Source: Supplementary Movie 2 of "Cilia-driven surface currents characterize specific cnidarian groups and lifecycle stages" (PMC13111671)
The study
The authors place fluorescent microbeads on or just above live cnidarians from many groups and life stages, film how the beads move, and track them to learn whether the body surface drives directed flow.

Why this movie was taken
It covers transitional stages of the scyphozoan (jellyfish) life cycle, between polyp and medusa. An opening text card names the animals: Stomolophus meleagris strobilae, and Aurelia cf. coerulea ephyrae and strobila. The animals are live, with no genetic label or drug treatment mentioned. The round red-orange objects are the beads, which act as passive tracers of water or mucus movement; they are not part of the animal. The study used beads of 1–5 µm and 63–75 µm; which size is used here is not stated. Recordings were made in white light or under a fluorescence stereomicroscope at 24 frames per second; playback speed, elapsed time and scale are not given. Which clip shows which animal should be taken from labels in the frames, if any.

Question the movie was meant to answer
How do beads near the body surface behave at these life stages, and is there any consistent direction to their movement?

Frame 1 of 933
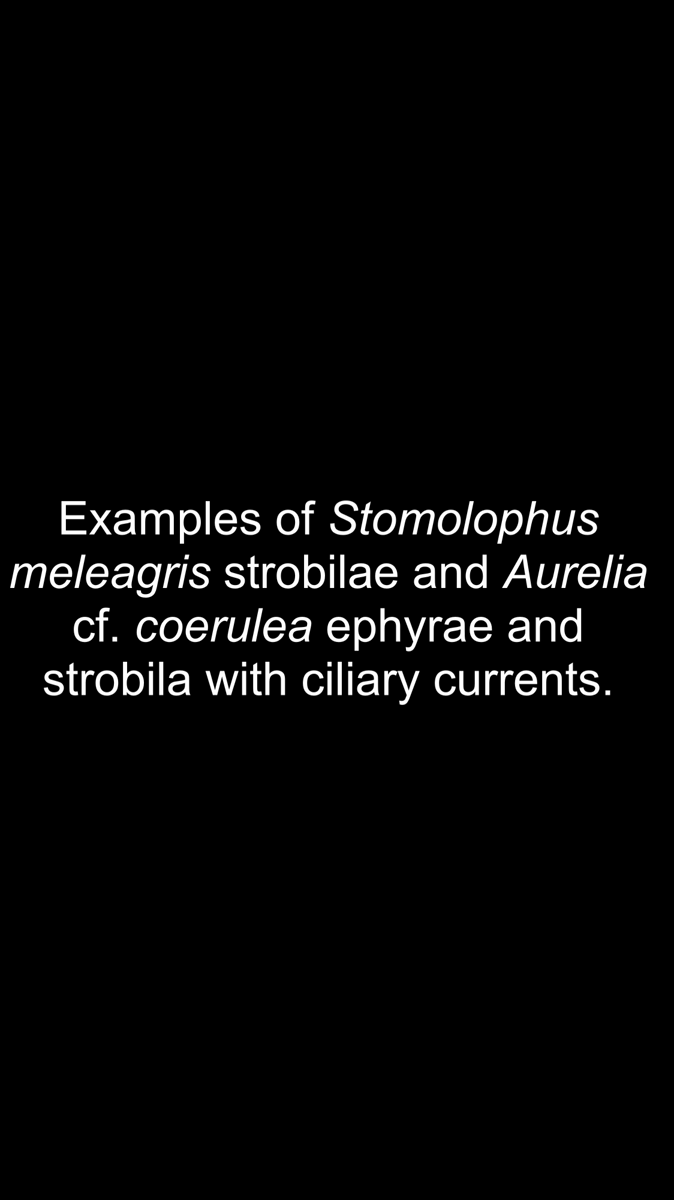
The system is the outer epithelium of jellyfish caught between polyp and medusa. In a strobila, the polyp's body column constricts crosswise into a stack of discs, and each disc grows into an ephyra, a small juvenile medusa with a mouth-bearing manubrium, paired lappets and sensory rhopalia. From other work, many cnidarian epidermal cells each carry a single motile cilium, and gland cells among them secrete mucus. At this scale viscosity dominates, so cilia with asymmetric strokes, aligned across neighbouring cells, can drag a thin layer of water or mucus steadily along the surface. Such a current could clear debris, carry food particles or thin the layer that limits gas exchange.

Striated swimming muscle also moves water, and ephyrae, including those still attached to a strobila, can pulse. The beads should help separate the two: ciliary transport predicts continuous drift along the body between contractions, whereas pulsing predicts jerky, to-and-fro displacement in time with the beat. Background drift or settling would carry beads regardless of the animal's shape.

No animal or bead is visible yet, so the tissue's state is unknown. The opening card names the stages and attributes the currents to cilia, which is the authors' interpretation, still to be weighed against the bead paths.

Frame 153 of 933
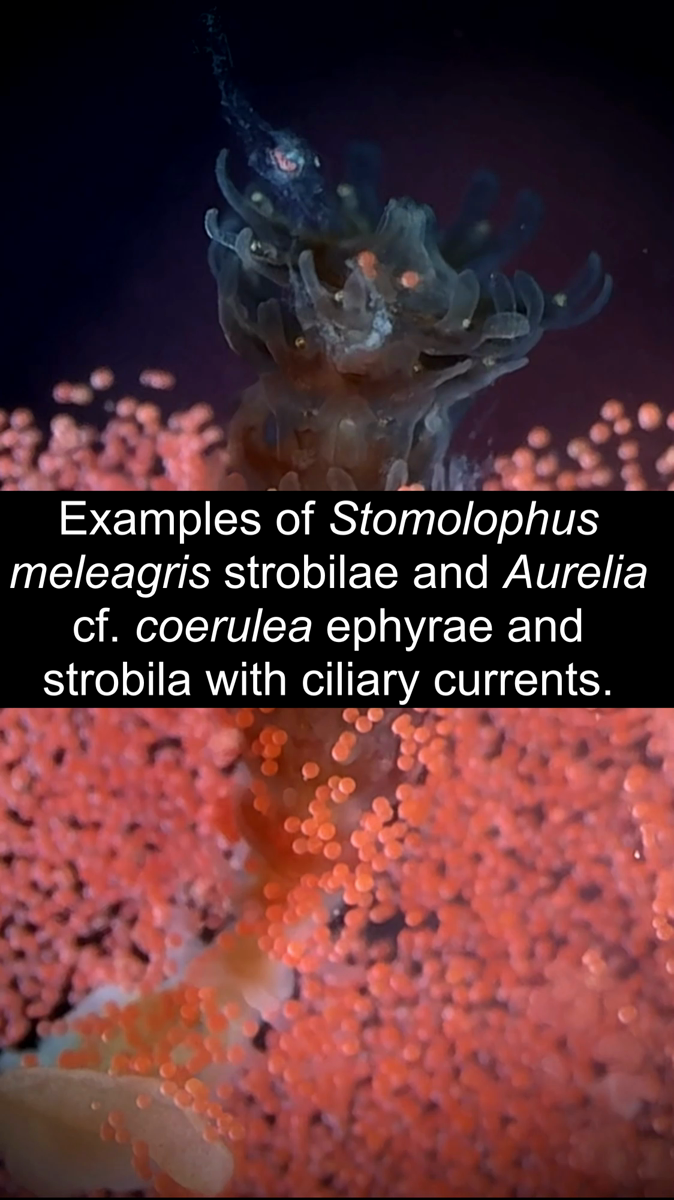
The animal is a strobila well into metamorphosis. Its terminal disc has become a nearly complete ephyra, with flared, translucent lappets, small bright spots between them that are probably the rhopalia, and a central projection that is probably the manubrium. It is still joined to the column, where smaller lappet-like buds suggest younger discs below, so muscle and epidermis are maturing from the free end downward.

Beads lie thickly around and against the lower column, but only a few rest among the terminal lappets. A wispy strand holding pinkish material extends beyond the lappets, probably mucus that has trapped beads or debris. This would fit cilia carrying a mucus sheet toward the free end and shedding it there, but beads settling around the base could also explain the distribution, and pulsing could throw the strand off. With no earlier view of the animal, neither transport nor its direction is established. The beads' size relative to the disc favours the 63–75 µm class.

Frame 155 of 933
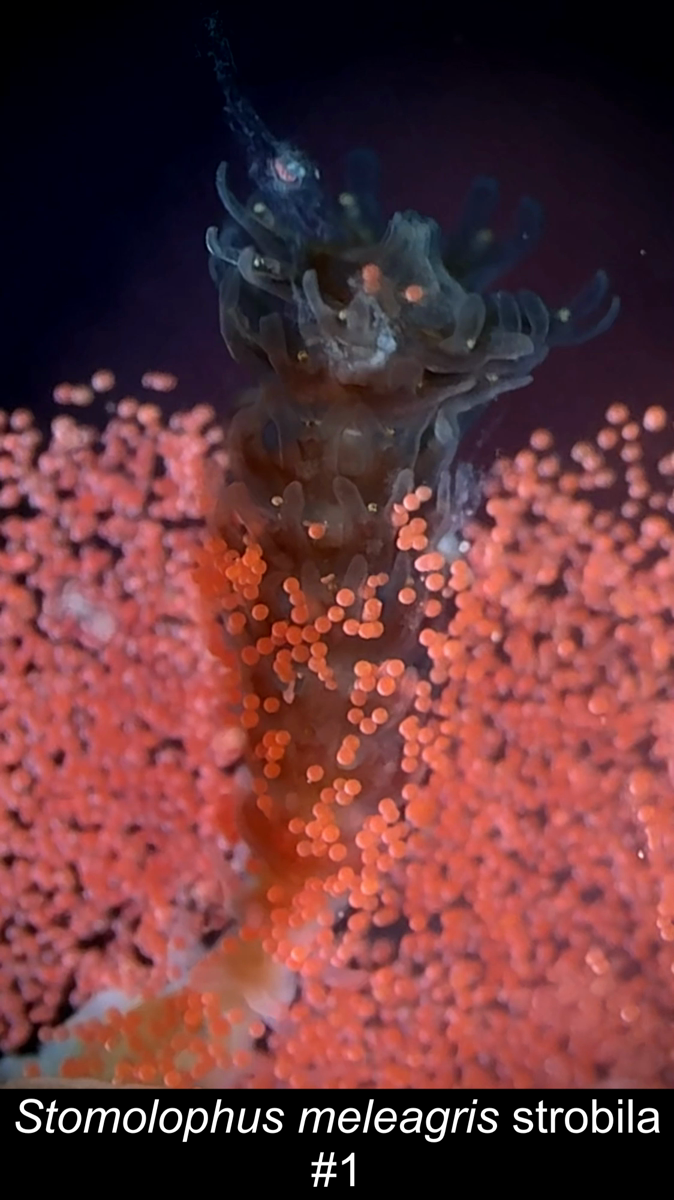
The animal is a *Stomolophus* strobila, and the exposed column confirms the staggered metamorphosis inferred earlier. Below the terminal ephyra, successive tiers bear shorter lappets and small bright spots, probably rhopalia, while the lowest part shows no obvious lappets. Several discs are therefore maturing at once, with the oldest at the free end.

In this brief step the upper tiers shift slightly toward the base, by less than a bead's width, while the surrounding beads barely move. The lower column also moves less, so the body probably shortened or tilted a little, perhaps by muscle contraction. Beads on the upper column shift with the tissue, which is passive carriage rather than ciliary transport, so their paths must be judged against the body surface.

Beads on the column thin out toward the terminal disc, and whitish, mucus-like material lies beside the middle tiers. Both could reflect ciliary transport or simply where beads were deposited; no directed current is shown yet.

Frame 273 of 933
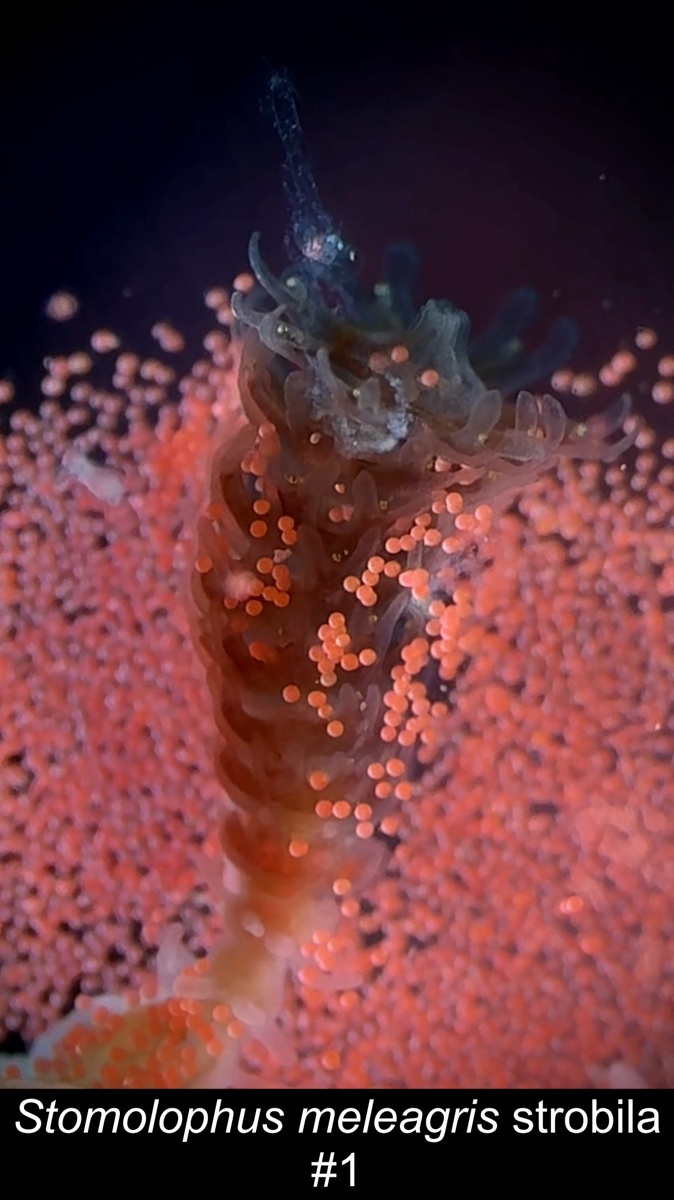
The strobila's surface carries material steadily from base to free end while the terminal ephyra's muscle fires a burst of contractions. Its lappets fold fully inward and reopen five times, first after a long quiet spell, then in close succession, before the animal settles again. The closest closures are about eight to ten frames apart, two and a half to three per second if playback is real-time, near the rate of over 3 Hz reported for free ephyrae (PMC10276012), so swimming muscle works before release.

The two kinds of motion separate cleanly. Beads on the column climb six to ten of their own diameters past successive tiers and gather beneath the terminal lappets on one side, leaving much of the lower column bare. They advance about as fast during the burst as in the quiet stretch after it, with only momentary setbacks of a fraction of a diameter as the tissue jerks. Pulsing therefore cannot be the main drive, and cilia are the most likely motor. The upper tiers and terminal disc meanwhile sink toward the base, the wrong way for passive carriage. A pale clump rises smoothly throughout. Debris beside the column also travels distally, so neighbouring water is probably entrained.

Two beads on the terminal disc move mainly with the tissue, perhaps held in mucus. A bead caught near the base of the distal strand swings out with the closures and returns, so the strand tethers it and shedding remains unproven.

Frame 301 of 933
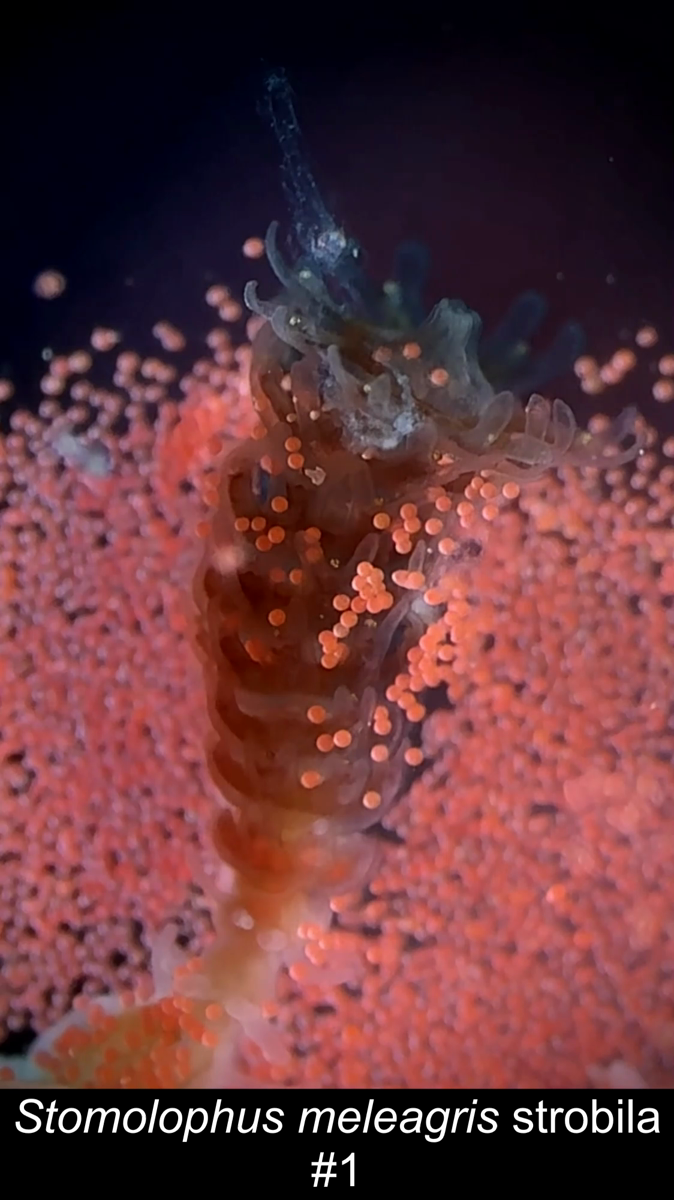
The strobila's epidermis keeps moving material from base to free end, and ciliary beating remains the best explanation. On the lower tiers, beads climb roughly three to four of their own diameters while the disc ridges beneath them stay nearly still, so shortening of the column cannot account for it. They cross furrows between developing ephyrae, suggesting that the current spans segments rather than circulating separately on each disc.

Near the top, beads on one side veer outward along the underside of the flared terminal disc toward its lappets, so transport follows the body's contour. The disc also flexes and partly relaxes, but beads climb throughout without reversing.

Most beads around the animal barely move, weakening general drift, though they may simply be resting on the bottom; the debris beside the column still travels distally. A few beads stay put beside the pale mucus-like material, probably stuck to it. One bead now lies beyond the lappets, but its release into open water is not established.

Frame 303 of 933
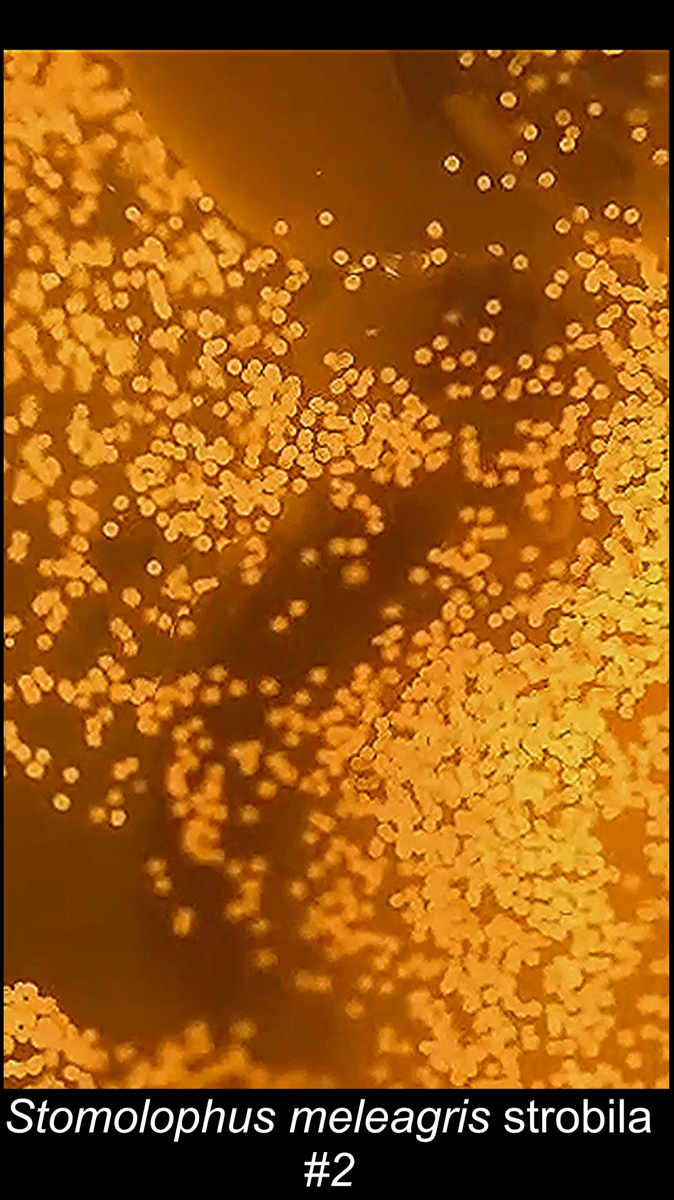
A second *Stomolophus* strobila now replaces the first, so the change is a cut between recordings and not a response of the first animal. It offers an independent test: if base-to-free-end transport belongs to the epidermis at this stage, and not to one animal's posture or local drift, beads here should also travel along the body and across successive discs.

Much more of the field is crowded with beads, and the tissue shows only as smooth, brownish areas and darker bands between them. These bands may be folds or furrows between developing discs, but no lappets or rhopalia can be identified confidently, so base and free end remain uncertain. Beads form clusters and loose rows, which could reflect mucus binding, collection by a surface current or simply uneven settling. They also lie at different depths, so some may be above or beside the epidermis. This single view shows no transport direction and neither strengthens nor weakens the ciliary explanation from the first strobila.

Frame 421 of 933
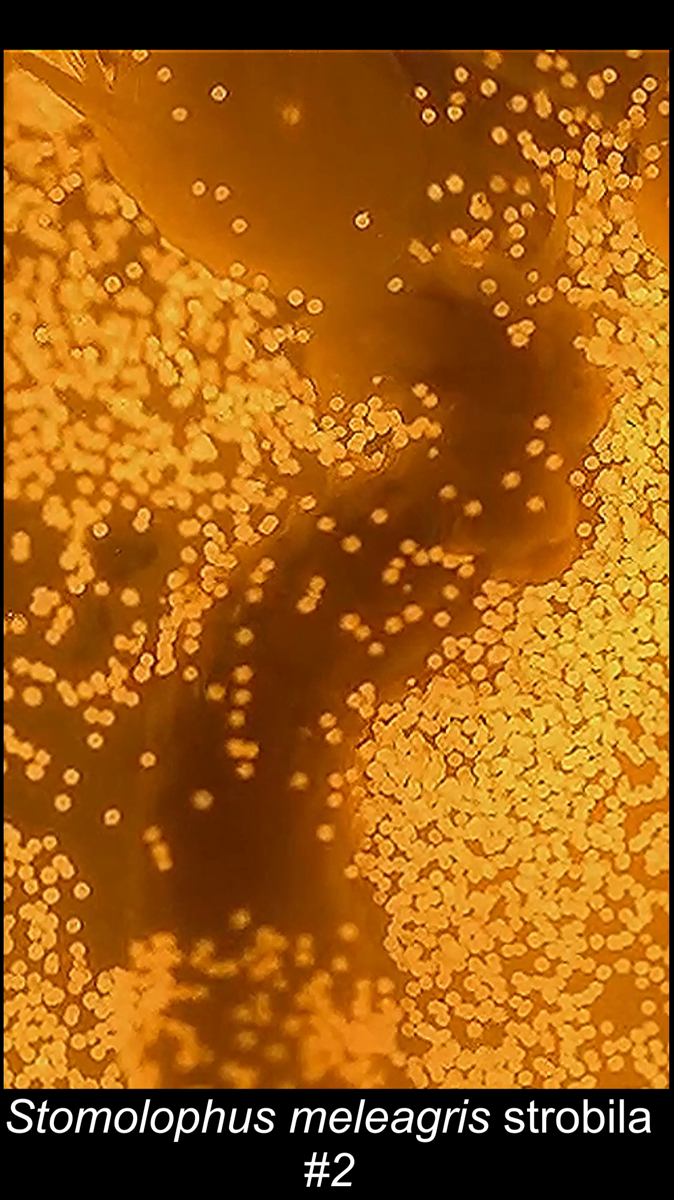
The second strobila repeats the pattern of the first: beads travel along its column toward the broad, smooth body above, probably the terminal ephyra, so surface transport is not peculiar to one animal. As beads leave, the column emerges as a bent, dark stalk topped by rounded lobes; the dark band is therefore mostly the column itself, not furrows between discs as I suggested.

Beads over the stalk advance by many diameters without obvious reversal, while several beside it stay nearly fixed, which argues against uniform drift and favours epidermal cilia. Those near one margin move more slowly, perhaps because they are lodged in mucus or because the current is weaker there. Fresh beads enter from below, and a few reach the broad body.

That body also shifts or spreads toward the column, opposite to the bead motion, so tissue movement alone cannot explain the climb. A bead crowd beside the lower column advances the same way, so entrained water probably extends beyond the epidermis, though local drift could contribute.

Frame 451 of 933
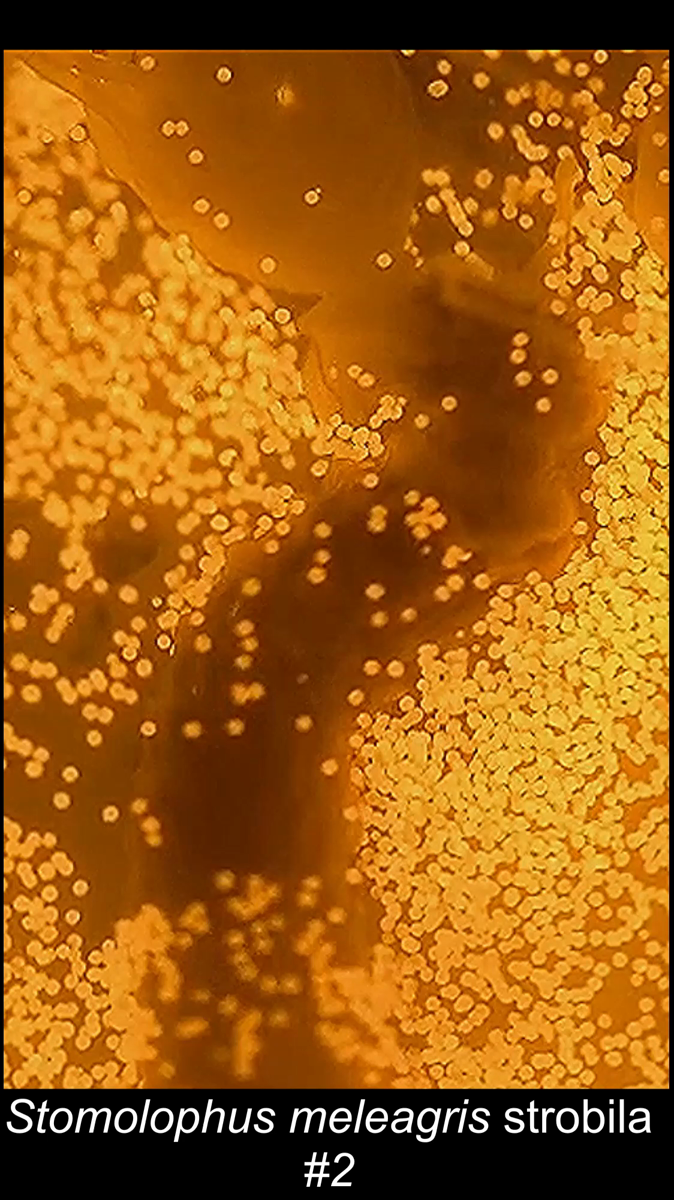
The second strobila keeps moving beads steadily toward the terminal disc, as expected if many epidermal cilia beat continuously. Mid-column beads climb about three to four of their own diameters, with no pause or reversal, while the column's outline hardly shifts. This makes a muscular pulse or column shortening an unlikely drive.

The flow is uneven. Beads over the upper lobes below the disc advance faster, about six diameters, while a pair along the stalk's margin gains only about one and a half to two and beads farther outside it scarcely move. That steep falloff fits a thin layer driven by the surface better than uniform drift. The marginal pair's steady advance also favours weaker current there over firm attachment.

Several beads then travel along the terminal disc away from the column, going three to four diameters farther than the disc itself shifts, so the route continues onto the developing ephyra. Others linger in the crease beneath it, probably in mucus or sheltered flow. A pointed, probably lappet-like edge becomes clearer beside this crease as the disc shifts slightly, supporting its identification as the terminal ephyra.

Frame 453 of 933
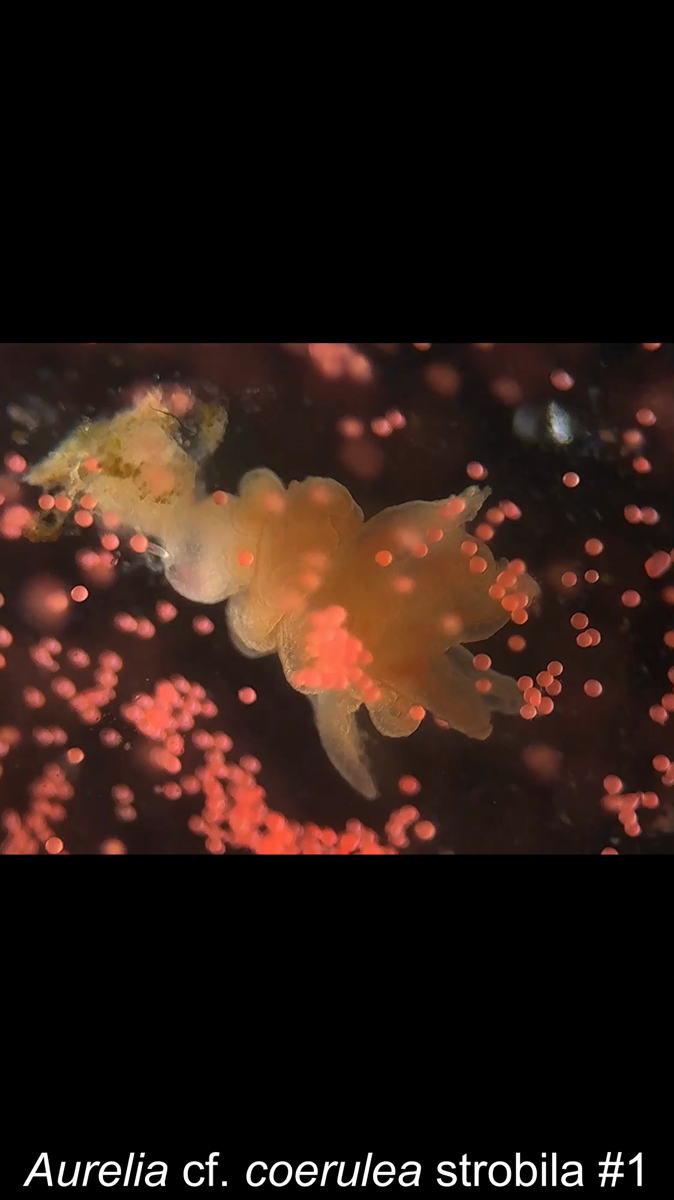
The system is now an *Aurelia* strobila, so this is a cut to another species and not a change in the second *Stomolophus*. Its metamorphosis is also staggered. A narrow pale stalk, ending in a ragged, encrusted part that is probably the polyp's foot, leads to rounded lobes of developing discs, then to long, flared lappets at the free end. One slender pointed arm projects sideways from a distal tier, probably a lappet of an ephyra beneath the terminal one.

With base and free end identifiable, this animal can test whether the base-to-free-end current extends beyond *Stomolophus*. A dense bead clump sits over the distal discs, and others gather around the lappet tips, while the stalk carries few. That would fit distal transport by epidermal cilia, perhaps with mucus holding the clump together, but uneven deposition could produce it too. No direction is shown yet; beads must advance relative to the lobes, independent of any lappet contractions.

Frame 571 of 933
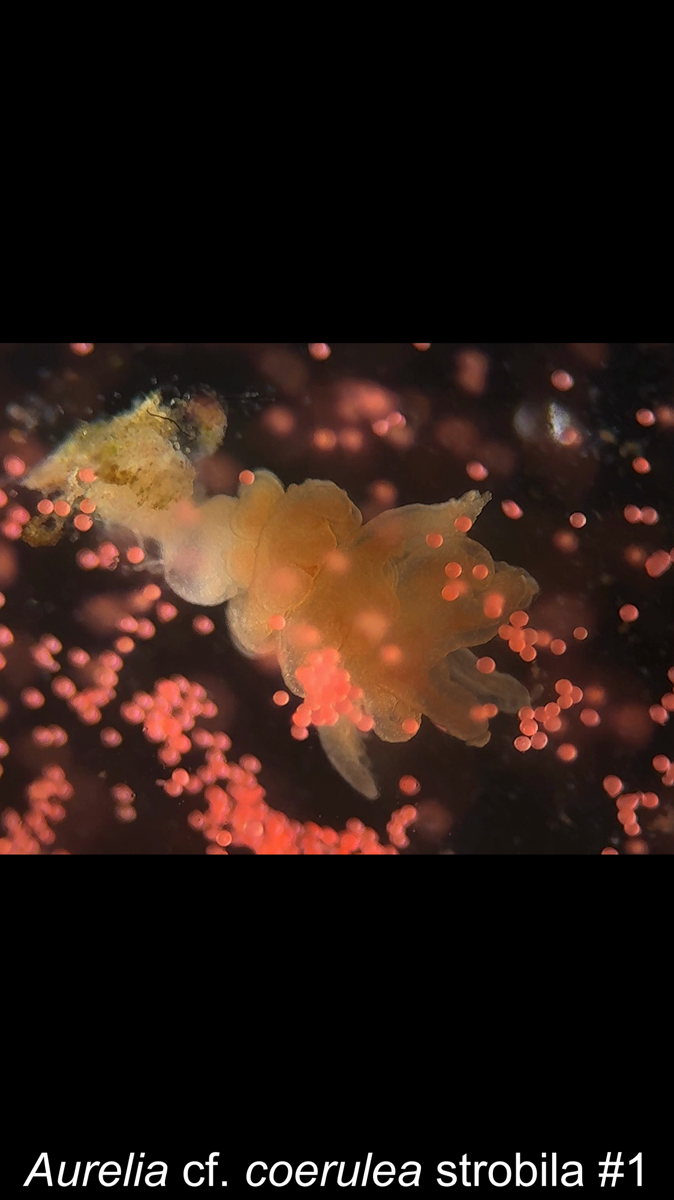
Two motions overlap on the *Aurelia* strobila: a broad crosswise drift of the water, and a weaker distal transport along parts of the body surface. Free beads beyond the lappets travel about four to seven of their own diameters crosswise, and out-of-focus beads over the discs, probably suspended above them, mostly go the same way by two to five. Beads around the base, probably resting on the bottom, barely move. The dense clump over the distal discs and the beads bunched at a lappet's tip slip about two diameters with the drift, so they report the surface poorly; mucus may hold the clump together.

A few paths do not follow the drift. One bead on the terminal disc first goes partly with it, then turns and runs straight toward the lappet tips, more than four diameters distally in all, and its neighbour gains about two. Another, at the column's upper edge, climbs round a rounded disc lobe against the drift, about two diameters and distally. The discs and lappets hold nearly still, with no visible pulse, so beating epidermal cilia are the likely drive for these beads.

One bead near a lappet's edge stays put, so adhesion or locally weak beating is likely there. With so much background flow, this is weaker evidence for ciliary transport than in *Stomolophus*.

